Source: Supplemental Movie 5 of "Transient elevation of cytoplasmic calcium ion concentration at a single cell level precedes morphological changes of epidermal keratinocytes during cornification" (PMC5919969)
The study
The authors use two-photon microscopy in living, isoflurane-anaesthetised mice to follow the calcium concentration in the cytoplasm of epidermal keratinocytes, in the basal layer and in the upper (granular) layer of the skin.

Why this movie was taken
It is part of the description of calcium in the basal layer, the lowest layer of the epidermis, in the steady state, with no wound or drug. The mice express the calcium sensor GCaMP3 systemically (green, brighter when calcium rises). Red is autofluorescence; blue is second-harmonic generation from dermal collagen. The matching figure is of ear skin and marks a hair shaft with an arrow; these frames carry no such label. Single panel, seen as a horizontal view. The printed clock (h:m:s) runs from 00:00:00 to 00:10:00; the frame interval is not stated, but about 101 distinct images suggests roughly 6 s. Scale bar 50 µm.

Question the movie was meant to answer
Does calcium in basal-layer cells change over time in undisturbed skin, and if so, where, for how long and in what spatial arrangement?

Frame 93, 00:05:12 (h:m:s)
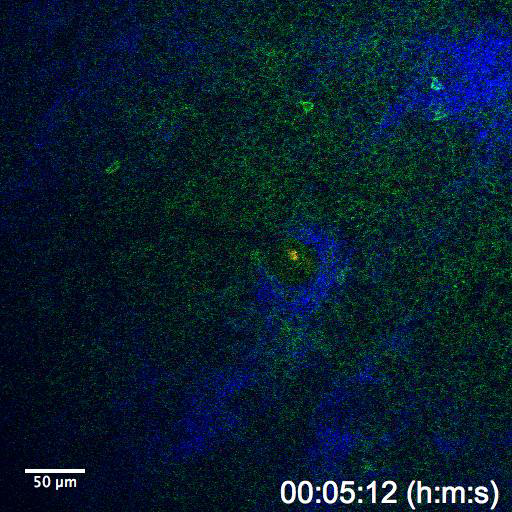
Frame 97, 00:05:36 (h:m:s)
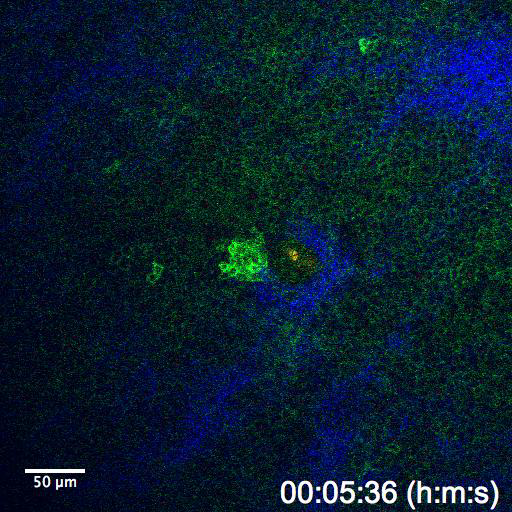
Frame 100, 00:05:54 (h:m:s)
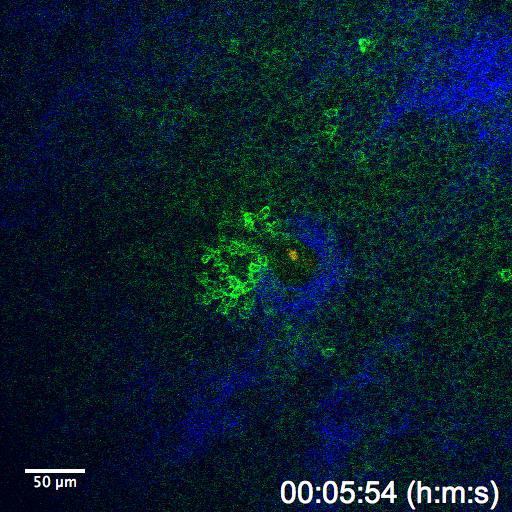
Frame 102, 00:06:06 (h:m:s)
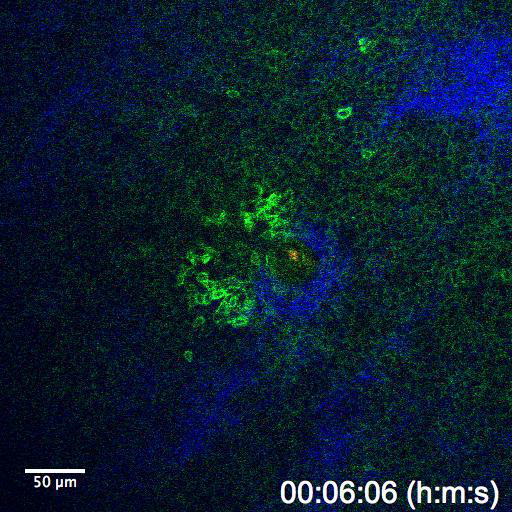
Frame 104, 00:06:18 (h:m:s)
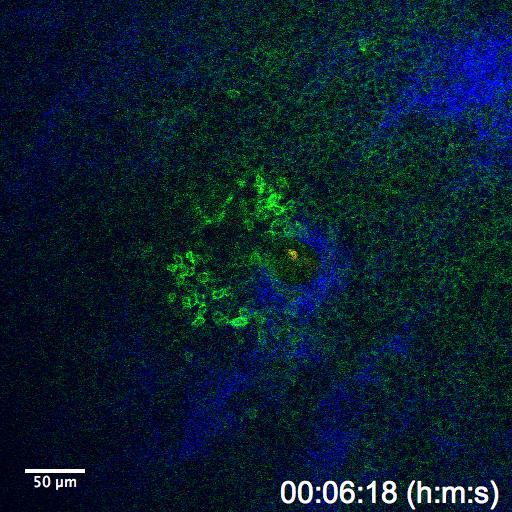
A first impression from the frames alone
Wave ignition has phases: a near-simultaneous burst, a slow pause, then steady travel. Seen: a disc about 30 µm across lights within one 6 s interval, widens only slowly to 5:36 while its cells brighten further, then the front moves at about 1–1.6 µm/s as the core empties. Inference: this resembles nucleation, in which a shared stimulus hits many cells at once and a threshold must be passed before relay begins. A single pacemaker cell feeding a relay should instead give a small seed growing at one speed.

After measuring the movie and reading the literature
Skin calcium wave starts fast, then spreads slowly
In the one wave start that was filmed beside a hair follicle in living mouse skin, a patch of cells about 28 µm wide raised its calcium within a single 6-second interval, then spread at about 0.6 µm per second for 12 seconds and about 1 µm per second after that, without a true pause.

In resting mouse ear skin, basal keratinocytes show single-cell calcium spikes, clustered spikes and radial waves that begin beside hair follicles. Does the second wave of Movie 5 ignite in phases: burst, pause, travel? Only this one ignition was filmed, every 6 s and in one plane, so its cause cannot be tested here.

The burst is seen. The site is silent at 5:18, and at 5:24 a disc 28 µm across is evenly lit. Growth from its centre would need 2.3 µm/s or more, about twice the later speed, which excludes a single in-plane cell relaying at constant speed. The pause is not seen. The front moves at 0.56 µm/s for 12 s, then at 1.07; step-to-step speeds are noisy and a small curved front should be slow anyway. Later travel matches the published 0.95 µm/s. Core brightening is how every recruited cell behaves.

For the mechanism the nearest evidence is Movie 2, at 2 s. Of seven clusters, four began with 6-32% of their final area and filled over the next seconds; two were 60-64% lit, and one was 89% lit, in their first frame. Fast local spread can therefore imitate a simultaneous burst at 6 s, but synchronous recruitment is also present or at least unresolved. All seven stopped at 13-21 µm radius; only two held a plateau. The same size scan that finds the waves of Movie 5 (18 frames above 1500 µm²) finds none in Movies 2, 3 and 4, so ignition was not replicated.

My reading, an inference, is that the wave's seed is of the clustered-spike kind and kept going. Against it, cluster frequency climbs with laser power while radial waves vanish, and the clusters come from another field. A shared stimulus remains open at about 30% and arrival from within the follicle at about 20%.

The paper states that waves originate from a few cells and gives one mean speed; Fig. 2a steps by 18 s and leaves out the ignition frames. A later 2 s study of the same layer describes neighbourhoods firing simultaneously or as a propagating wave, and fly discs and models show local spikes against long waves. What remains new is a time course for one ignition. Imaging a small volume at 5-10 Hz over many ignitions would settle which reading holds.

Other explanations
1. Shared stimulus hitting many cells at once (ATP puff, hair or follicle input, dermal cell), then relay: the first reader's idea. FOR: even brightness in frame 95; cluster F 89% lit in one 2 s frame, B and D 60-64%; the paper links some clusters to an oval cell and dermal stimulation. AGAINST: 4 of 7 clusters start from under a third of their area. About 30%. Untested in Movie 5.
2. Out-of-plane arrival of a wave already running along the follicle epithelium. FOR: the seed lies beside the follicle, origins are always around follicles, and the upper part of the frame 95 disc lacks the clear nuclear holes seen lower down. AGAINST: a compact disc, not a crescent along the rim. About 20%. Untestable in one plane.
3. One cell relaying at a constant 1 µm/s: it would need about 14 s for a 14 µm radius but the disc appears in under 6 s. In this plane, under 5%.
4. Geometry for the slowing alone: a small curved front is slower, and cells are discrete 8-10 µm steps (established knowledge). Not excluded, about 40%.
5. Drift, splice or display artefact: no shift, even frame differences. Under 3%.
6. Laser-evoked seed: clusters increase with laser power, but radial waves do not. About 5%.

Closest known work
Nearest, opened: PMC5919969 (source) names the three patterns, the few-cell origin and one mean speed. Left as new: the burst-then-faster-travel time course of one ignition, and the 2 s filling kinetics of 7 clusters.
PMC10140546 (opened, passages): mouse basal layer at 2 s; neighbourhoods spike 'simultaneously or in a propagating wave', rare waves over hundreds of cells (2.85%); Cx43 loss restricts neighbourhoods. Same tissue, already covers both modes of local recruitment; in passages read, no ignition kinetics at a follicle.
PMC5317010 (opened, passages): fly discs, waves from small sub-regions spreading radially and confined spikes that stop; 15-36 µm/s.
PMC8601605 (opened, passages): initiator and standby cells with a PLC threshold give spikes, transients or waves; a model precedent for arrest against escape, not skin.
PMC3963930 (opened, passages): evoked keratinocyte waves of finite range, ATP plus gap junctions, in vitro.
PMC5640625 and PMC3706728 (search abstracts only, not opened): astrocyte near and far phases; nucleation model.

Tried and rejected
First wave as a replicate: already expanded (R50 about 42 µm) at clock 0. Precursor in frames 80-94: none. Row order in the seed: no scan gradient. Core brightening as a special phase: rejected. 'All clusters grow gradually then plateau': rejected, since only 4 of 7 start below a third of their area and 2 of 7 plateau. Waves in Movies 2-4: none by a scan that does find the main movie's waves. Movies 1, 6 and 7 were not opened. Literature searches gave no direct match for two-speed ignition in epidermis; they cover titles and abstracts only.

